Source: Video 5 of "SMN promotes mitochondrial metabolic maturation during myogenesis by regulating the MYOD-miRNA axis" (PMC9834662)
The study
The authors ask what the SMN protein, which is deficient in spinal muscular atrophy (SMA), does in developing skeletal muscle. They use human iPSC-derived myogenic cells, mouse C2C12 cells, and muscle stem cells (MuSCs) from neonatal Δ7-SMA model mice, and test the effect of supplying the microRNAs miR-1 and miR-206.

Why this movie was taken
It belongs to a set comparing myotubes grown from wild-type MuSCs, Δ7-SMA MuSCs, and Δ7-SMA MuSCs given miRs by lentivirus. This one is the miR-treated Δ7-SMA condition; the related figure uses MuSCs from the tibialis anterior muscle. Cells were differentiated in 2% horse serum. Moving images were taken with a Sony SI8000 cell motion imaging system under continuous square-wave electric stimulation (25 V). This is the raw image capture, a single greyscale panel with no colour-coded marker or motion map. The label "ROI 0" is printed at top left. Frame interval, stimulus timing and scale are not given.

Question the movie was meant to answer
Do the miR-treated Δ7-SMA myotubes move under electrical stimulation, and if so where, how much and with what timing?

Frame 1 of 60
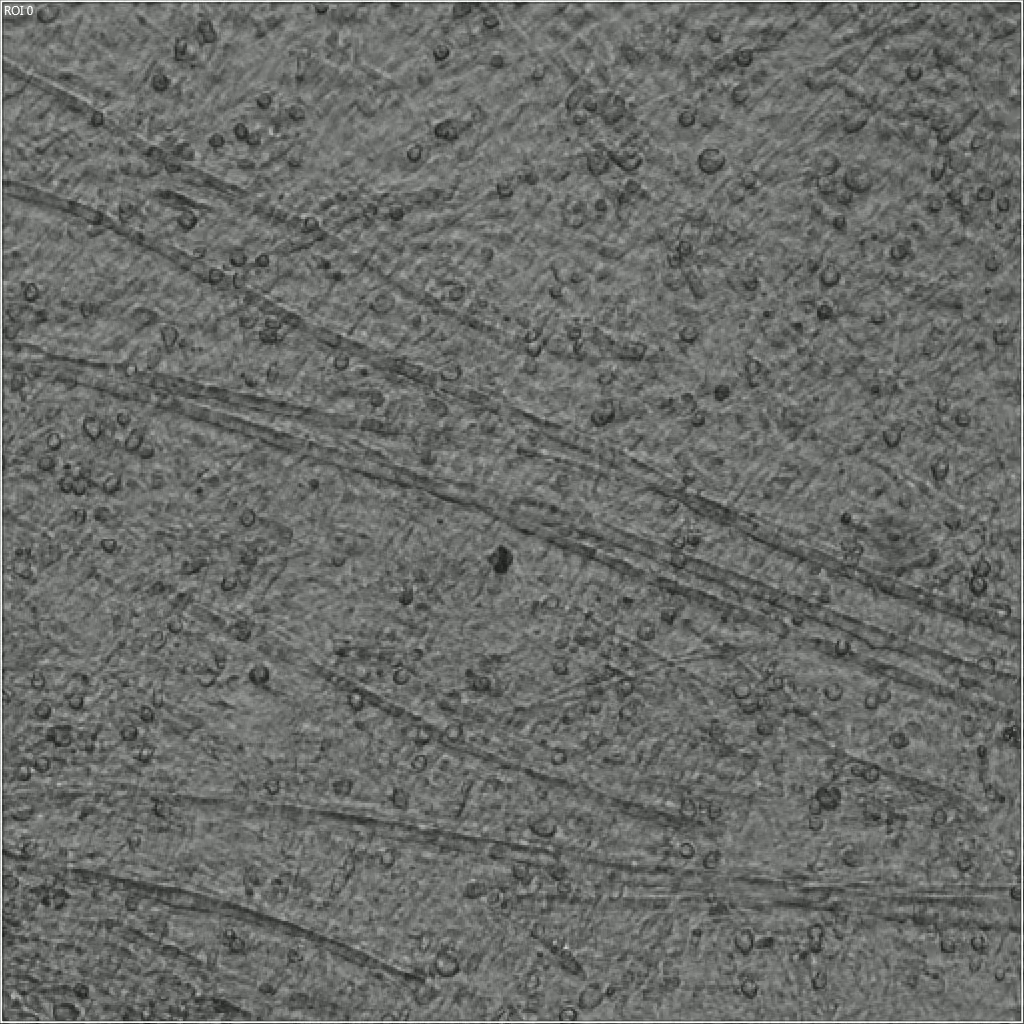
The miR-treated Δ7-SMA muscle stem cells have fused into myotubes: long, narrow cells run roughly parallel across the culture, some spanning most of the field and some lying side by side as bundles. Such length fits end-to-end fusion of many myoblasts, though nuclei and sarcomeres cannot be resolved in this unlabelled transmitted-light image. Between the myotubes lies a textured layer, probably unfused mononucleated cells and matrix, dotted with rounded bodies that are likely loosely attached or dying cells.

In mature myotubes generally, a field pulse depolarises the membrane, voltage sensors in the T-tubules open ryanodine receptors, and calcium released from the sarcoplasmic reticulum lets myosin pull on actin. The tube shortens, then relaxes as SERCA pumps calcium back. Visible twitching therefore needs excitation, calcium release, assembled sarcomeres and anchorage all to work. SMN deficiency could weaken any of these; the test is whether supplying miR-1 and miR-206 leaves cells able to contract.

The myotubes look extended and straight to gently curved, without obvious buckling or contraction knots. One still cannot separate rest from a held contraction, so this frame serves as a positional reference. Passive cells and debris attached to a shortening myotube should be dragged with it, whereas drift would carry everything together.

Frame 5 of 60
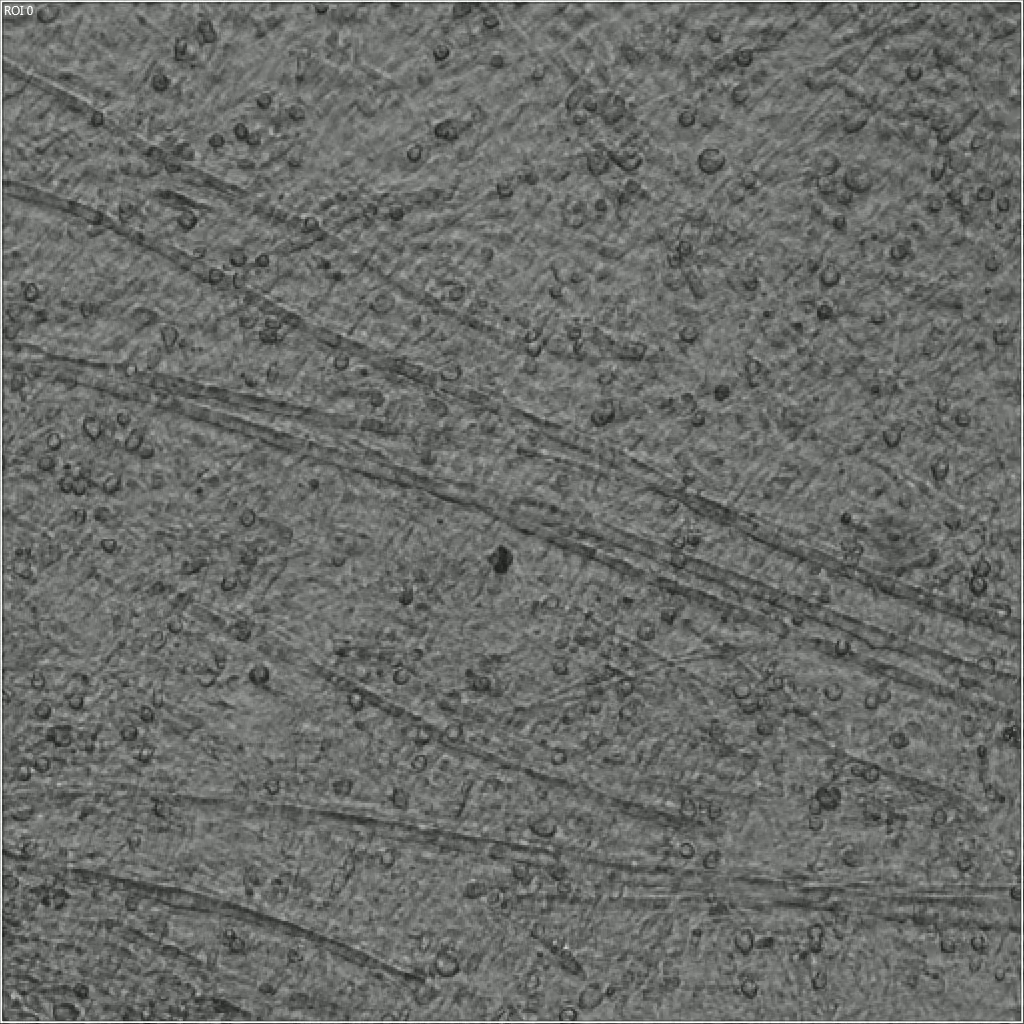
The myotubes are at the same resting posture, but this stretch says little about whether they contract. The first four images are identical, so the tubes, their tips and the rounded cells beside them could not have shown any movement until the fifth. There, only one end of the central bundle and the short curved tubes near the lower edge of the culture differ at all, and by an amount at the limit of detection.

No twitch can be called from this, and none can be excluded. The cells may be between pulses, or the repeated image may simply have hidden a small movement. The extended, unbuckled tubes still make rest more likely than a held contraction. What the interval provides is a reference layout, against which tubes that shorten should drag attached neighbours while unattached parts of the layer stay put.

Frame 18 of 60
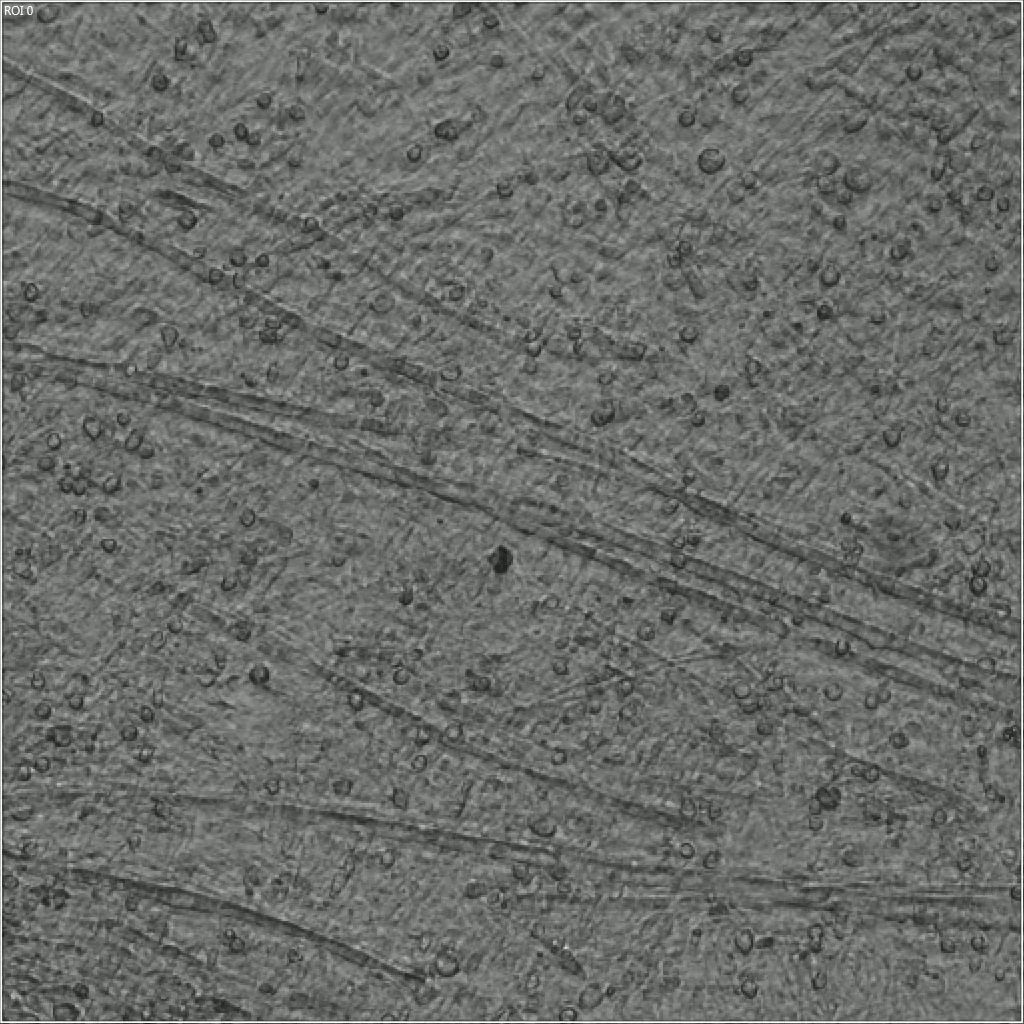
The miR-treated Δ7-SMA myotubes contract and begin to let go again. From about frame 10 the central bundle, the long tube just above it and the long tube below it start to shift together; they are displaced most at frames 14–17, and by frame 18 the bundle and lower tube have largely come back. The movement is tiny, about one twentieth of a tube's width or less, but it follows the tubes, while the layer far from them stays still, so drift of the whole culture cannot explain it.

The two ends of the bundle swing sideways in opposite directions and the middle of the lower tube slides along its own length, as expected when anchored, slightly curved cables pull on one another. The cell layer around the lower tube is tugged with it. A smaller shift of the curved tubes near the lower edge, with one end of the bundle, comes first, over frames 5–9. It could be a neighbouring tube contracting earlier, or tension passed through the layer.

A reversible pull of this kind implies working sarcomeres and anchorage. Calcium release and reuptake probably drive it, but nothing here reports calcium, and no pulse mark shows what triggered it.

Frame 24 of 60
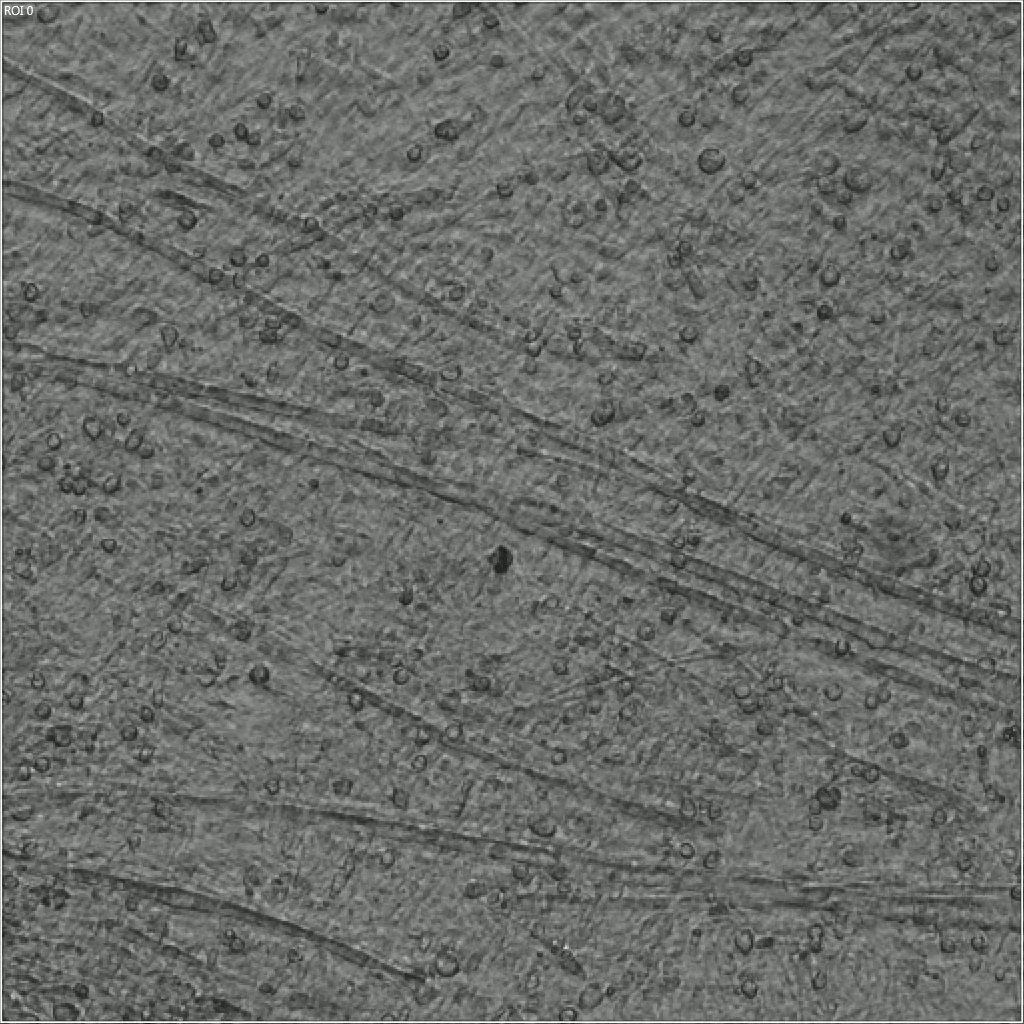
The myotubes finish relaxing and then rest. The central bundle and the long tube below it are already almost back at frame 18 and reach their resting position over the next few frames. The tube just above the bundle is still displaced at frame 18, makes most of its return by frame 19 and then creeps back more slowly. It therefore lets go slightly later than its neighbours, which suggests that these tubes relax as separate cells.

The return shows that the preceding pull was a reversible contraction, with no retraction or detachment. The tube tapering to a tip near the lower edge keeps its end point, and rounded cells along the tubes keep their places, so anchorage has held. In muscle generally, SERCA pumping calcium back into the sarcoplasmic reticulum permits this relaxation, and elastic recoil of the stretched cell layer probably helps return the tubes. After frame 20 there is only slow settling, so this is a quiet interval between contractions.

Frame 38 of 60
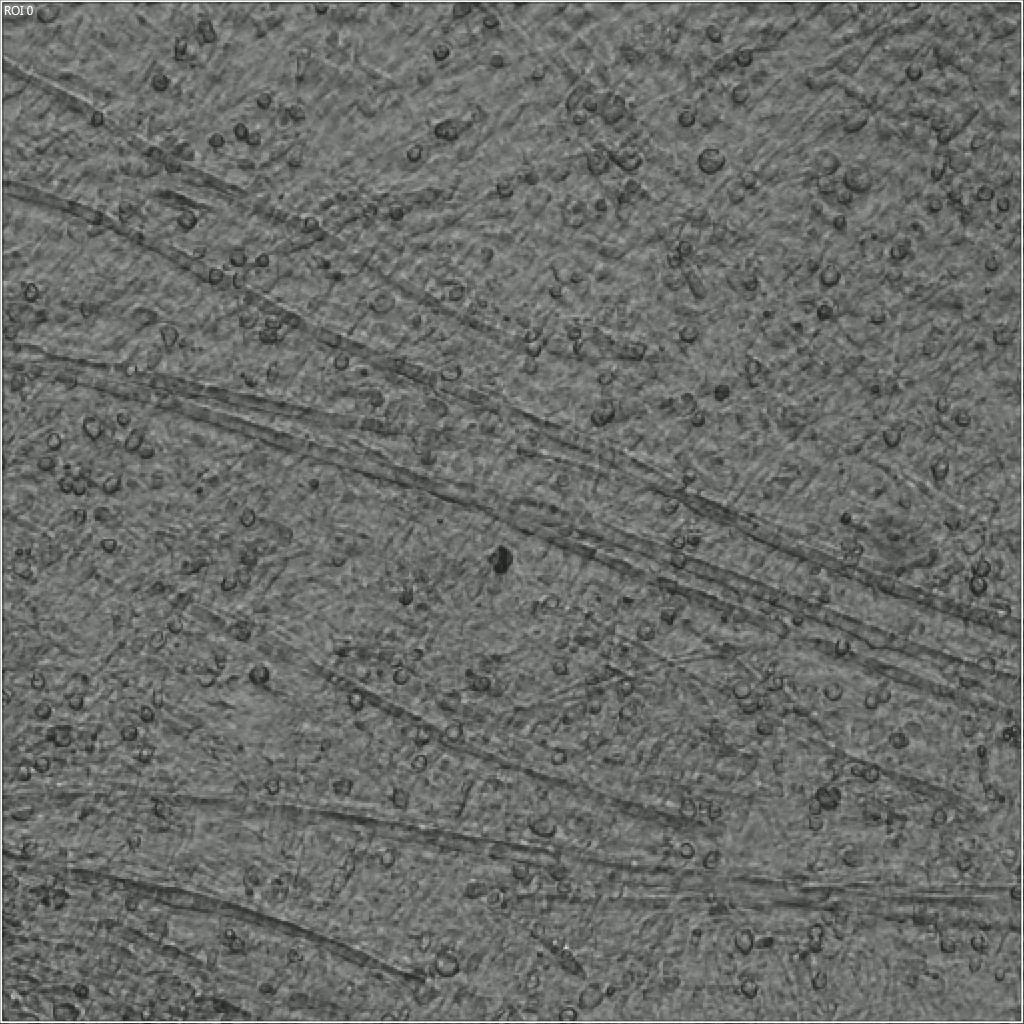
The myotubes go through a second contraction and relaxation. The curved tubes near the lower edge and the neighbouring end of the central bundle shift first, at frames 25–27, while the bundle's far end moves slightly the opposite way. The main pull follows: by frame 30 the bundle and the long tube below it have moved in the same directions as in the first contraction, they stay displaced to frame 33, and they are back by frames 34–35. The second pull comes about 16 frames after the first, so the behaviour is beginning to look rhythmic.

The lower-edge tubes lead the main pull by about four frames in this cycle. If one pulse excites all the tubes, that lead would mean different delays; an early contraction outside the view, transmitted through the layer, would also fit. The tube just above the bundle contributes little this time, with only a small displacement near frame 30. It may have responded weakly or briefly, though video compression could have hidden part of its movement.

Full release between the two pulls argues against fused, tetanic tension. Rhythmic contraction is what pacing produces in other myotube cultures, where twitches follow the pulses (PMC3534077), but the pulses themselves are not marked here.

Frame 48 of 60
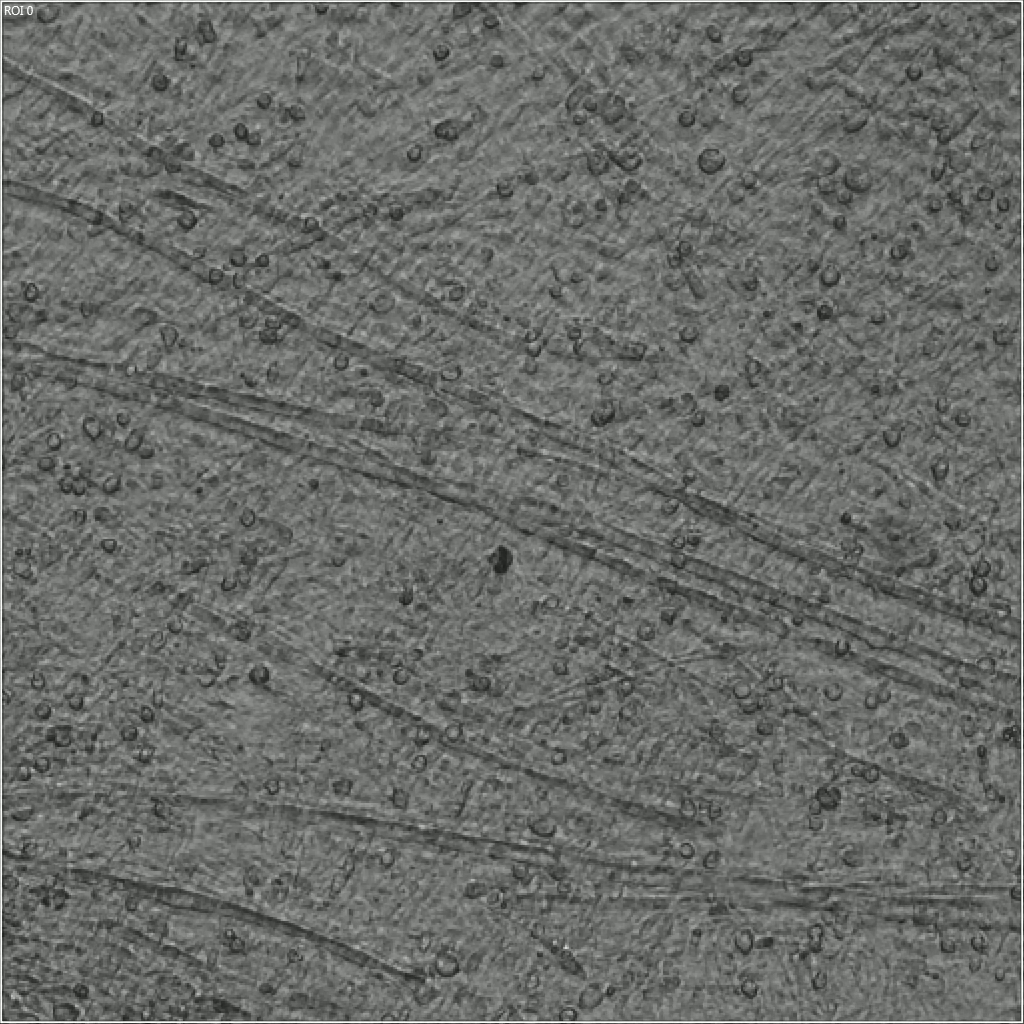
The myotubes pass from rest into a third contraction. They settle until about frame 40, then the curved tubes near the lower edge shift over frames 41–45, again ahead of the rest. At frames 46–47 the central bundle, the long tube above it and the one below it move almost together, and at frame 48 they are held in the displaced position.

This repeats the earlier pattern about 16 frames on: the bundle's ends swing in opposite directions, and the lower tube slides along its length in the middle and moves sideways toward its end. The tube above the bundle, which hardly took part in the previous cycle, now joins fully. Its variable response while its neighbours repeat suggests that each tube has its own threshold or strength, although a hidden movement in the compressed video could exaggerate that.

The pull at frame 48 is at least as large as the first, so there is no sign of fatigue or of failing anchorage over three cycles. A rhythm with a steady interval fits external pacing, but spontaneous regular twitching is not excluded from this movie alone.

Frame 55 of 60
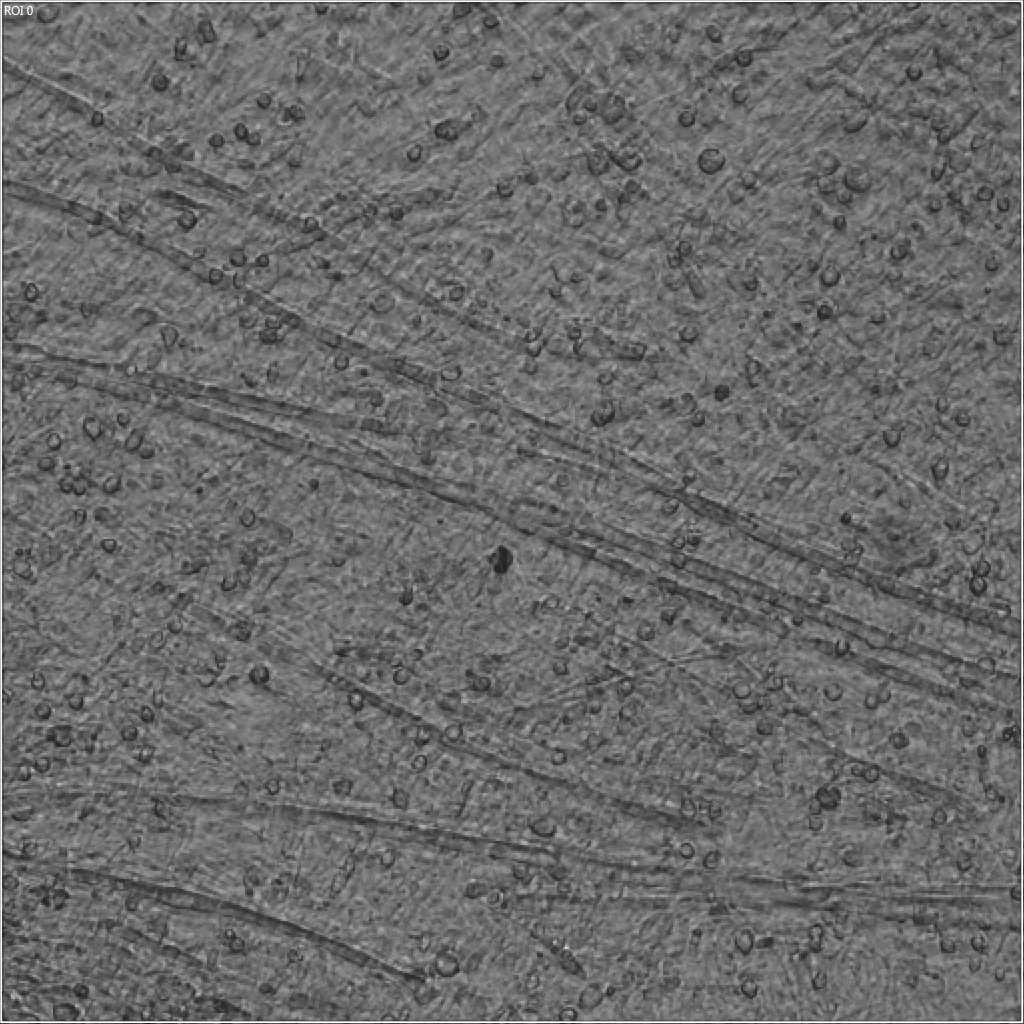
The myotubes release the third contraction and return to rest. The central bundle and the long tubes above and below it stay displaced through frame 49 and then swing back together by frame 50, the quickest shared movement of this interval. After that they settle slowly toward resting position, and rounded cells beside them keep their places.

The cell layer between the bundle and the lower tube moves back with them, so the tubes were transmitting force into their surroundings and not merely shifting within their own outlines. This also helps explain why the motion is so small: in culture generally, tubes held by a stiff base and an adherent layer contract almost isometrically, turning most of their work into tension. The nearly simultaneous release suggests that these tubes relaxed on a common schedule, as paced cells would. Complete return after each of three pulls makes lasting contracture or damage unlikely over the clip so far.

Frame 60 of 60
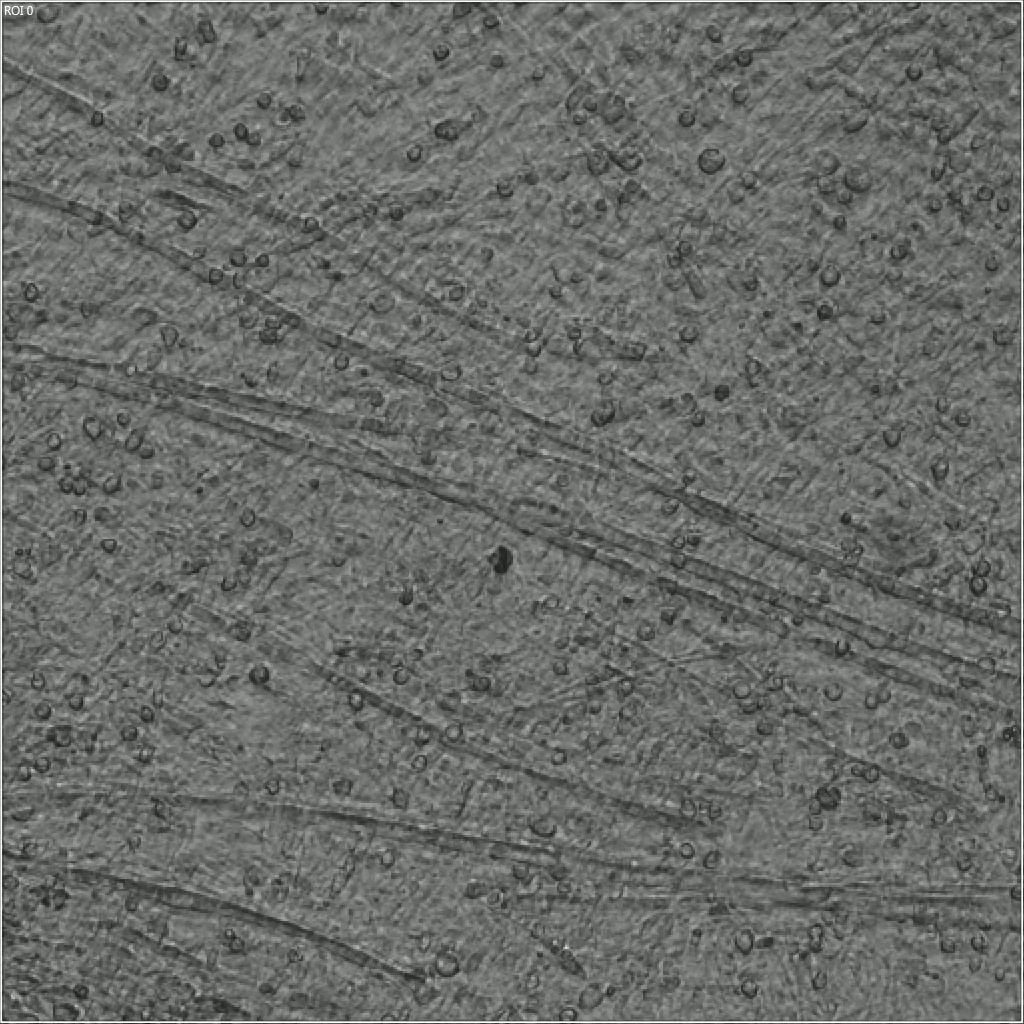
The myotubes appear to be entering another cycle as the clip ends. From frames 57–58 the curved tubes near the lower edge shift again, together with the neighbouring end of the central bundle, while the bundle's far end moves slightly the opposite way. This is the lead-in that preceded the second and third contractions, and it returns after the same interval of about 16 frames. The main pull of the long tubes has not begun by frame 60, so a fourth contraction is implied by the pattern but not shown.

The movie therefore shows that these miR-treated Δ7-SMA myotubes contract repeatedly and relax fully, over displacements of only about one twentieth of a tube's width. It does not by itself show that the miRs gave them this ability, because that needs the untreated cells. Nor does it locate what limits the motion: firm adhesion, sparse sarcomeres or weak calcium release could each keep it small. Calcium imaging and sarcomere staining of the same tubes would help separate these.

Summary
The miR-treated Δ7-SMA muscle stem cells had already formed long, aligned myotubes by frame 1, and these contract rhythmically. After a still start, in which the first four images are identical, the central bundle and the long tubes above and below it shift and return in three cycles: displaced at about frames 14–17, 30–33 and 47–49, and back toward rest by about 19, 34 and 50. The movement reaches only about one twentieth of a tube's width, too little to notice by eye. In these cells generally, depolarisation releases calcium, sarcomeres shorten, and calcium reuptake lets the tube relax; only the mechanical part is seen here. The tubes release after each pull, without lasting contracture or detachment. Curved tubes near the lower edge move a few frames before the rest, and by frames 57–60 they have started again.

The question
Yes, the miR-treated myotubes move. Motion is concentrated in the central bundle, the long tubes above and below it and the curved tubes near the lower edge, with the layer around the lower tube dragged along; the layer far from the tubes stays still. The cycle lasts about 16 frames; real times are unknown. The paper's motion map of this field marks the same long tubes and bundle. The wild-type and untreated Δ7-SMA movies show a similar interval of about 16 frames, which fits a pacing stimulus, although no pulse is marked. Measured the same way, rhythmic motion covers about half the wild-type field, an eighth of this one and a twentieth of the untreated one. That order fits partial rescue, but it rests on one movie per condition, with different contrast and tube density. Since some untreated tubes also twitch, contraction alone does not prove that the miRs worked.

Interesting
1. Curved tubes near the lower edge shift about four or five frames before the main pull, clearly so in the second and third cycles and again at the end. They may have a shorter delay to the pulse, or a tube outside the view may pull them through the cell layer. Confidence is high that they lead and low for the cause. Calcium imaging over a wider field with marked pulses would separate these.

2. The tube just above the bundle contracts clearly in cycles one and three but weakly and briefly in cycle two, when its neighbours contract normally. It may lie near its excitation threshold and follow pacing imperfectly. Confidence is moderate, because compression can hide small movements. Uncompressed recording at several voltages would test it.

3. A small structure between rounded cells above the tubes creeps slowly in one direction through most of the movie, by about one cell diameter, until it meets a neighbouring rounded cell. This is unlike the twitches, which reverse each cycle. It could be an unfused cell's protrusion or loose material. I am confident that it moved but not of its identity; membrane labelling would help.

